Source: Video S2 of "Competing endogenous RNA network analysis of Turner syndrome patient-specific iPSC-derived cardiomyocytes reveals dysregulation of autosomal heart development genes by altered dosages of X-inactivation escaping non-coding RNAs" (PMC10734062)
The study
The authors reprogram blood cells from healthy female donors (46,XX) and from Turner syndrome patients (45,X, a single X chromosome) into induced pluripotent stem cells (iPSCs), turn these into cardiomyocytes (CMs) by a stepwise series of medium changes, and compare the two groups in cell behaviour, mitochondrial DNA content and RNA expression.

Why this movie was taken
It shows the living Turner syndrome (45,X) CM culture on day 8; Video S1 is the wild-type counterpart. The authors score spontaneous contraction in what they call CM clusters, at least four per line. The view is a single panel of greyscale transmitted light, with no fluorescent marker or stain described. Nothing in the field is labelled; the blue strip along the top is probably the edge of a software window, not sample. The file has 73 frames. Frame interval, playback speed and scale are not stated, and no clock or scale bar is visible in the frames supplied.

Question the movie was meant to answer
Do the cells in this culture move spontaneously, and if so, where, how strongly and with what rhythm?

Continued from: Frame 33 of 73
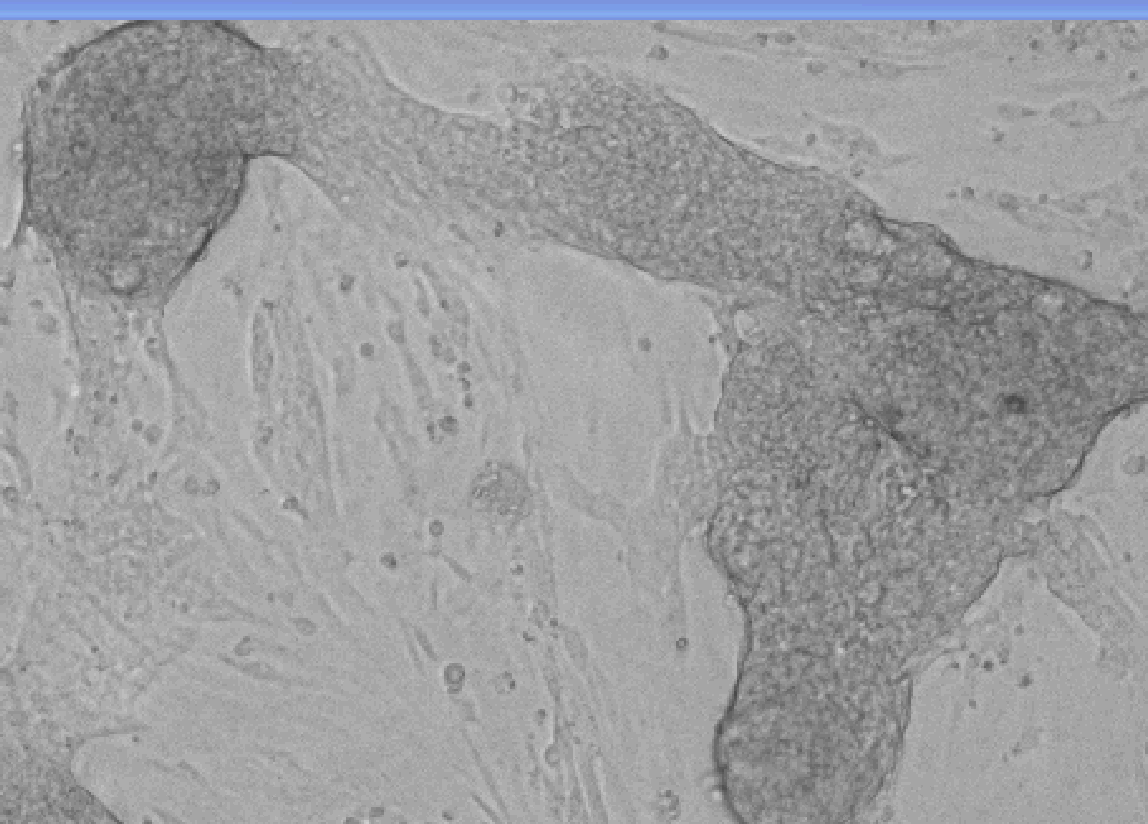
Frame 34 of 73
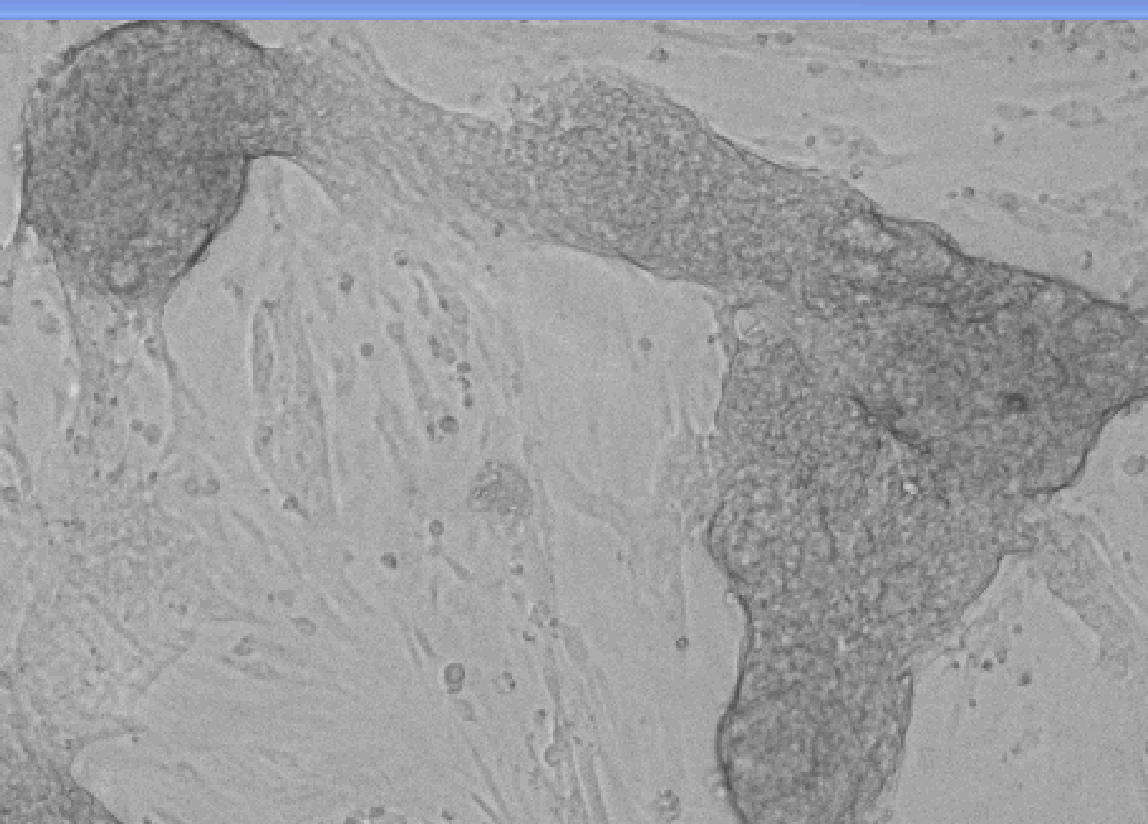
The culture beats again where the rhythm predicted, so the day-8 45,X cells appear to be driven by a fairly steady intrinsic pacemaker. The shortening that began in lobe, mound and ridge a frame ago now carries the broad body toward its upper margin, and the faint, narrow crease opens into the familiar stepped, gapped fold. The lobe is drawn up toward the body, the neck-facing side of the mound is drawn toward the ridge, and the ridge has lost about two percent of its area, while loose bodies outside the clusters stay put.

The same fold at frames 1, 12, 23 and 34 gives three equal intervals, to within about a frame. Such regularity probably means that one group of cells reaches threshold first and sets the pace for the rest; many independently firing groups should drift out of step. The fold's similar form each time suggests that force follows the same path, with the ridge pulling and the tissue around the crease stretching. Which region fires first remains unresolved, and this beat's recoil is still to come.

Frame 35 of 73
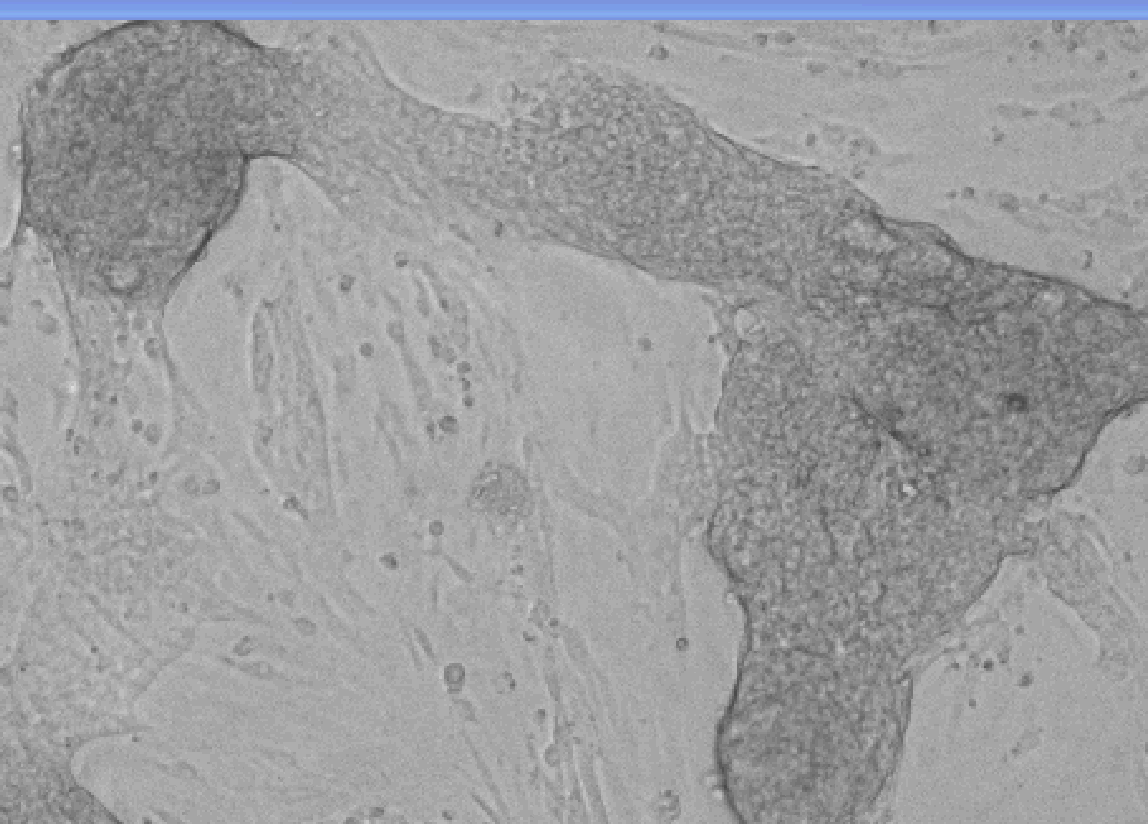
The clusters are part-way through relaxation, and they do not relax evenly. The lobe has given back about four fifths of its displacement in this frame, but the broad body only about half: its crease is nearly straight again, while the dark spot and the tissue near the upper margin are still shifted toward that margin. The ridge is still slightly smaller than at rest. The mound's neck-facing side has let go, and its outer edge now bulges outward, as it did in the beat at frame 12. Loose bodies stay put.

Cardiomyocytes are probably pumping calcium back into stores and out through sodium-calcium exchange, letting cross-bridges detach and strained tissue spring back, with the ridge and the body it pulls on releasing last. More shift remains than at frames 13 and 24, so this beat probably began a fraction of a frame later, or relaxes more slowly. The dark spot's lag means that it moves on a different path from the crease, not that its tissue is rigid. Folds at 12, 23 and 34 still give intervals of 11 frames.

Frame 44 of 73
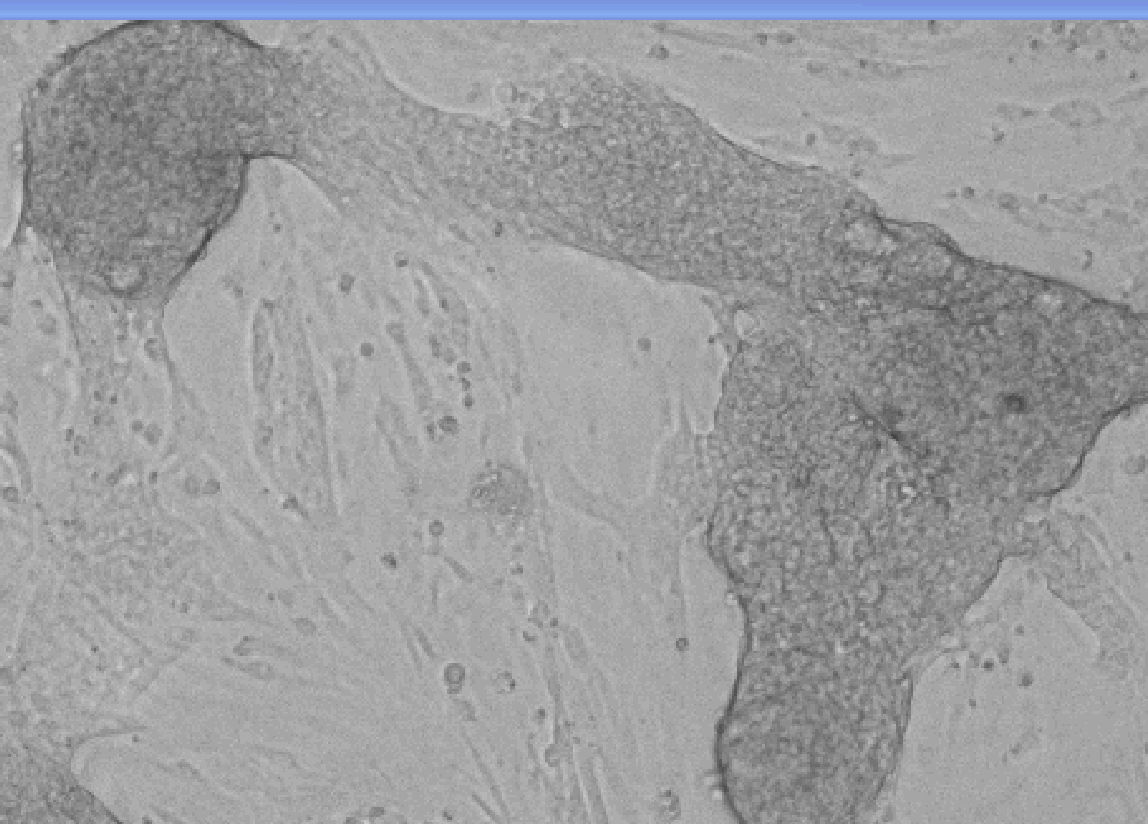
The clusters finish relaxing and then rest for the remainder of this interval. The shift left in the broad body and dark spot at frame 35 drains away within about two frames, the mound's outer edge comes back in from its bulge, and the crease stays closed as one thin line. From about frame 38 through frame 44, mound, ridge, body and lobe hold still. The complete return again argues against contracture: calcium is probably low and sarcomeres relaxed.

The last onset was at frame 33, and 11 frames later the tissue is still quiet, whereas frames 11, 22 and 33 each showed early shortening of the mound and lobe. This cycle is therefore slightly longer than the last ones, by part of a frame or more. Small variation of this kind is expected of pacemaking cells that drift to threshold on their own, and it suits a biological rhythm better than a fixed mechanical or recording cycle. The next contraction should follow almost at once if the rhythm is otherwise intact.

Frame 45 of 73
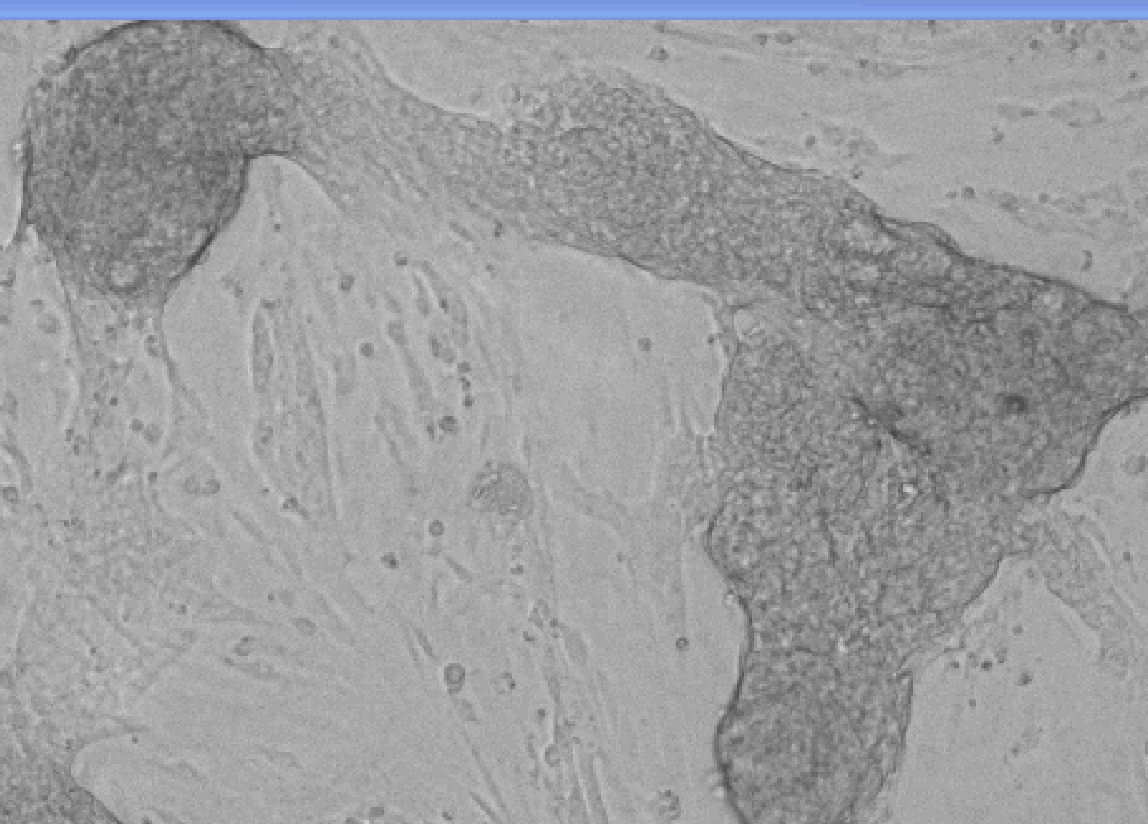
The culture contracts strongly, going from complete rest to a well-developed beat within a single frame. The ridge loses about two percent of its area and the neck, lower body and lobe about one percent each. The mound is drawn toward the ridge as a whole, and the lobe is drawn up toward the body. The upper part of the broad body has started to move toward its upper margin, so the crease is broader and more stepped, but the dark spot has moved only slightly. Flat cells away from the clusters and loose bodies hold still, while thin strands attached beneath the mound and beside the body are tugged along.

Cardiomyocyte shortening throughout the ridge and its neighbours would do this, with the broad body following later, as in earlier beats. The frame catches a middle stage between the weak onset at frame 33 and the full sweep at frame 34. This first movement comes 12 frames after the previous onset, so the cycle was a little longer this time, as the quiet at frame 44 suggested.

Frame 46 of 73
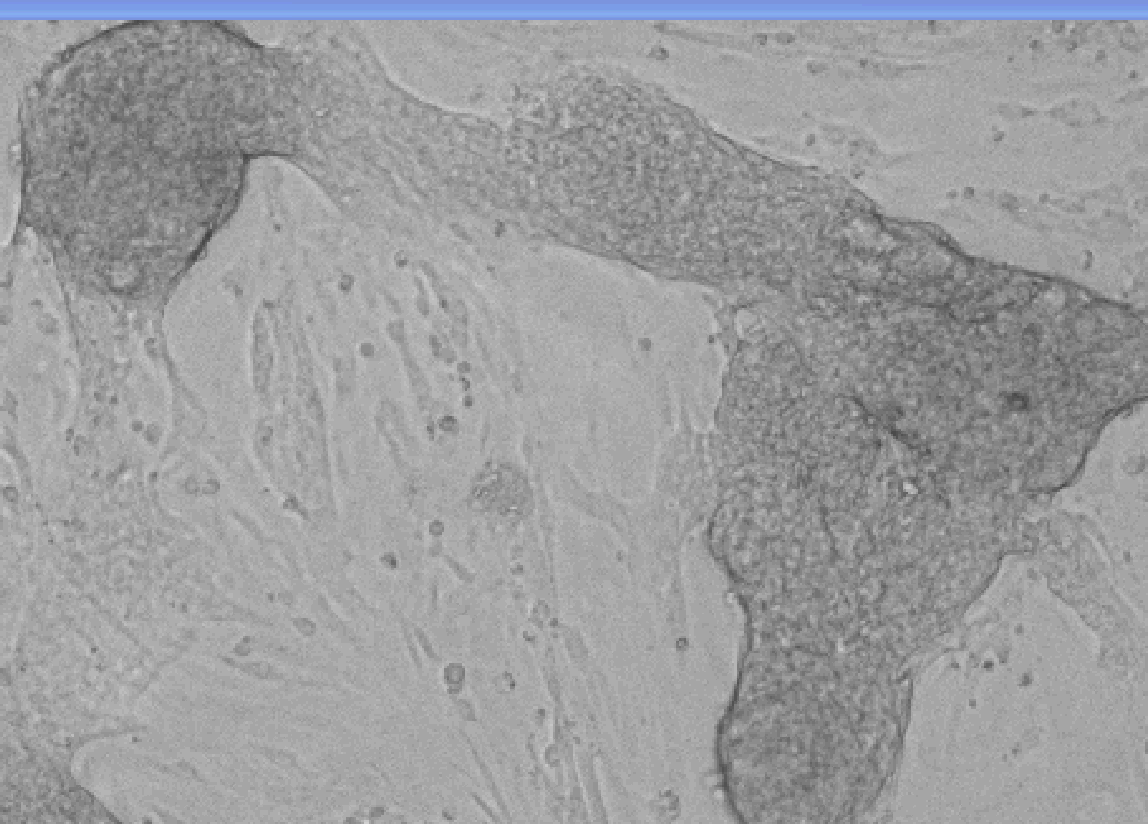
The beat reaches its peak in the broad body while the mound and lobe are already releasing. The body and its dark spot sweep toward the upper margin, the largest displacement of this beat, and loose bodies beside them stay put. The lobe slides back by about half, and the mound's outer edge swings from drawn in to bulging outward, leaving the mound slightly larger than at rest. The ridge remains more than one percent smaller in area, so it is probably still holding tension, or only starting to release, and stretching the tissue around it.

This is the order seen in earlier beats: mound and lobe first, broad body last. The outward swing of the mound is thus part of each beat and not a sign of a second contraction; it probably reflects recoil after the mound's own shortening, perhaps helped by tissue attached beyond it. The dark spot's large movement shows that the tissue around it is carried freely. A return of the body toward rest should follow.

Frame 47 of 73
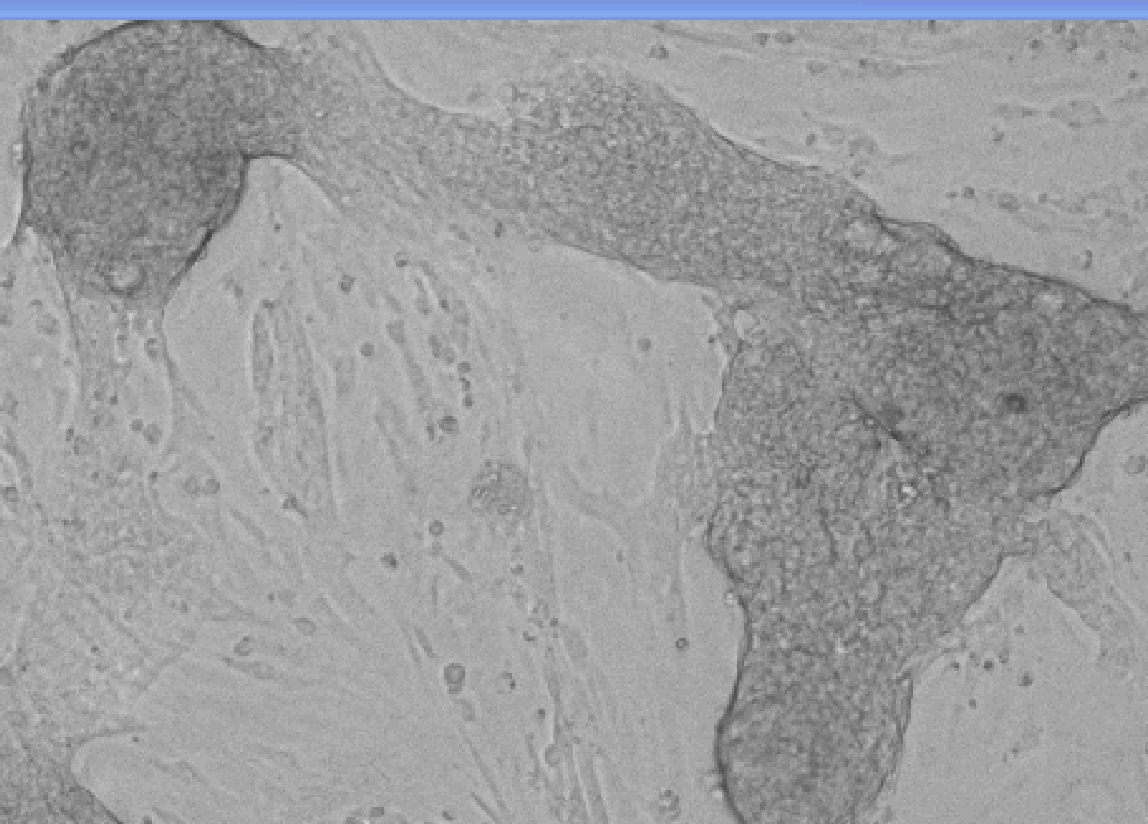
The culture completes its twitch: most of the displacement of the previous frame reverses at once, as expected when cardiomyocytes clear calcium, cross-bridges detach and strained tissue springs back. In the broad body, the dark spot and the pale patches nearest the ridge slip back from the upper margin, and the stepped crease closes into one straight, narrow line. The ridge regains nearly all of its area. The mound's outer edge returns toward the ridge and its pale patch becomes round and clear again, while loose bodies nearby hold still.

This configuration matches the long rests seen earlier, with only a slight shift still to fade. Mound, ridge, body and lobe settle together again, which fits shared excitation, though mechanical pull remains possible. The beat peaked in the body 12 frames after its last peak at frame 34, in step with the late onset, so the whole beat was delayed and its course was not simply stretched.

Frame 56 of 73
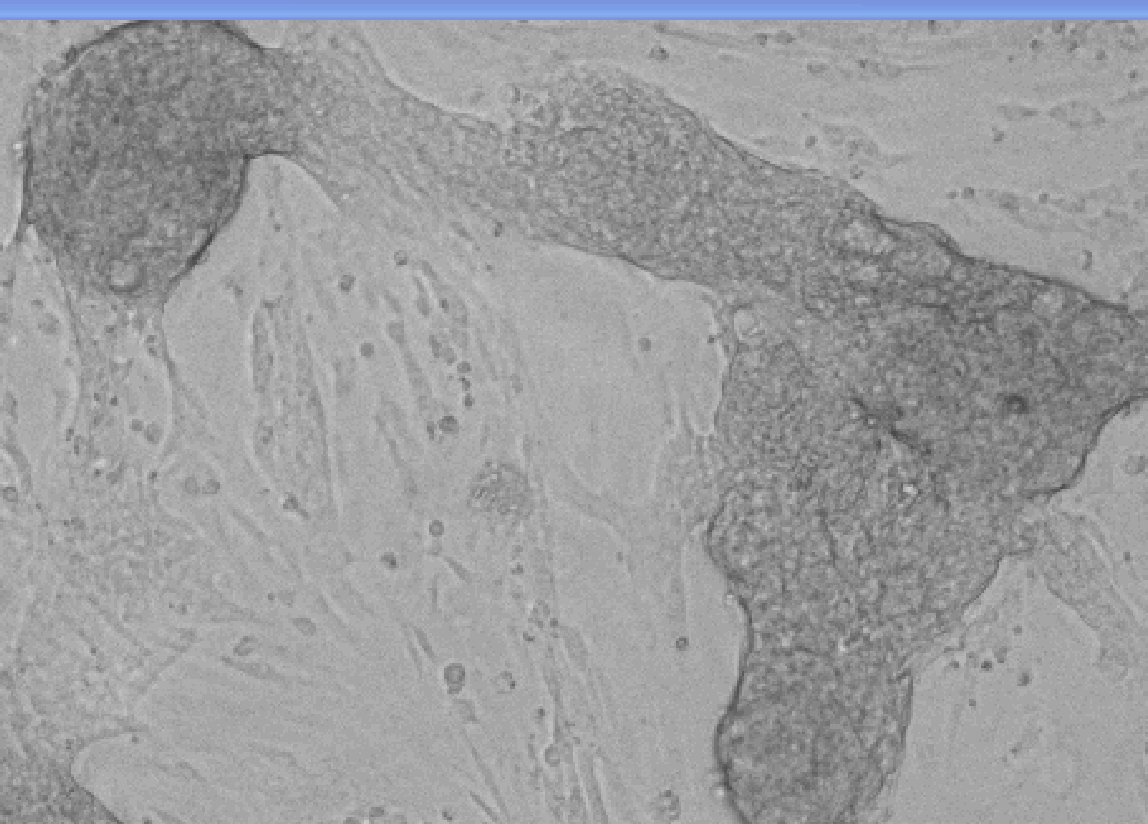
The clusters rest through most of this interval and contract again at its end. The last trace of the previous twitch fades within about two frames, and mound, ridge, body and lobe then hold still through frame 55. At frame 56 the ridge loses about two percent of its area and the lobe, neck and lower body about one percent each. The mound's outer edge and pale patch are drawn inward, the lobe is drawn toward the body, and the crease opens into the stepped, gapped fold. Loose bodies outside hold still, and only strands attached to the clusters are tugged with them.

Cardiomyocyte shortening in several regions within one frame, straining the fold, would explain this. The pattern is nearly the same as at frame 45, down to the dark spot having barely started to move, so the beat has been caught at the same stage 11 frames later. The long still phase is a real diastole-like rest: a beat as weak as those at frames 22 and 33 would have shown. Recoil should come next.

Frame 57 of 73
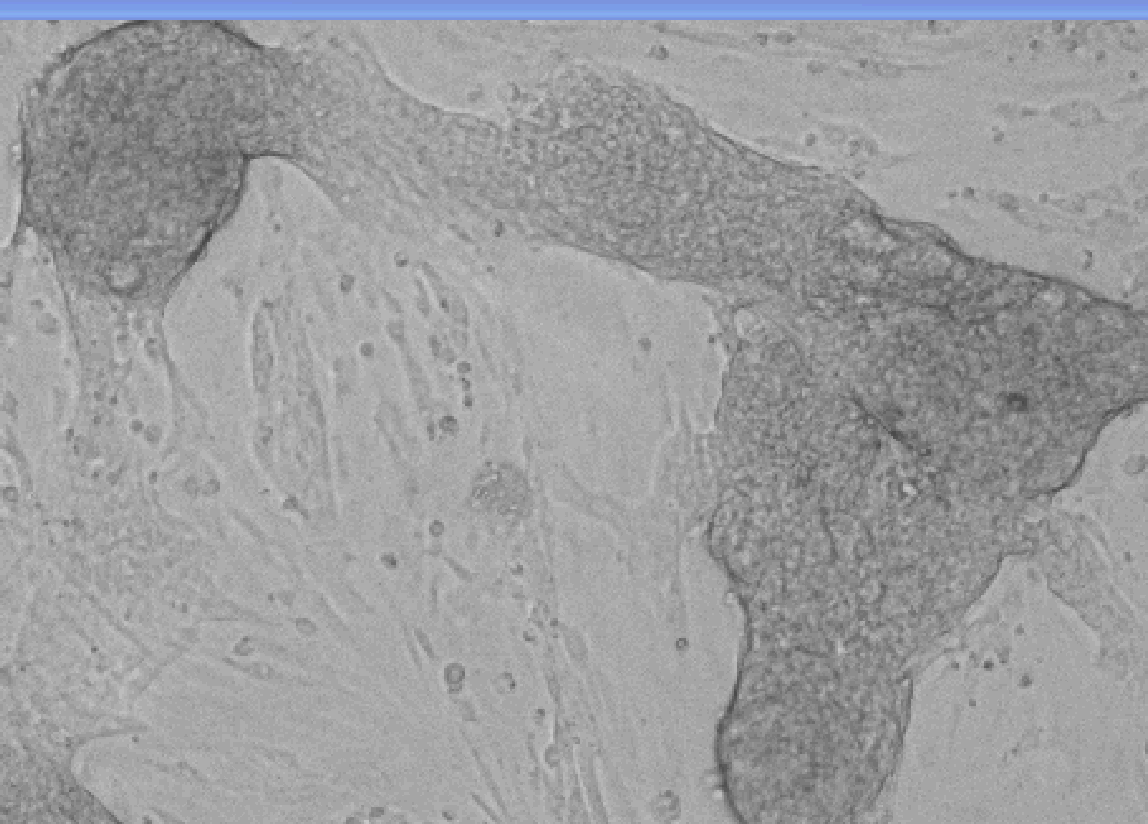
The clusters are relaxing, with the mound and lobe ahead of the broad body. The lobe gives back about three quarters of its displacement, the ridge regains more than half of its lost area, and the mound's outer edge swings from drawn in to bulging outward. The broad body lags: its dark spot and the pale patches under the upper margin have moved a little farther toward that margin than a frame ago, while the crease is already closing to nearly one straight line. Loose bodies beside both hold still.

This repeats the end of the earlier beats, when the mound and lobe let go first and the body last. The body's full sweep probably fell between these two frames, since its displacement here is only about half that of other peaks. Cross-bridges are probably detaching first where shortening began first, while tension remaining in the ridge still holds the body. The sequence follows the onset at frame 56 as frame 46 followed 45, but further into relaxation.

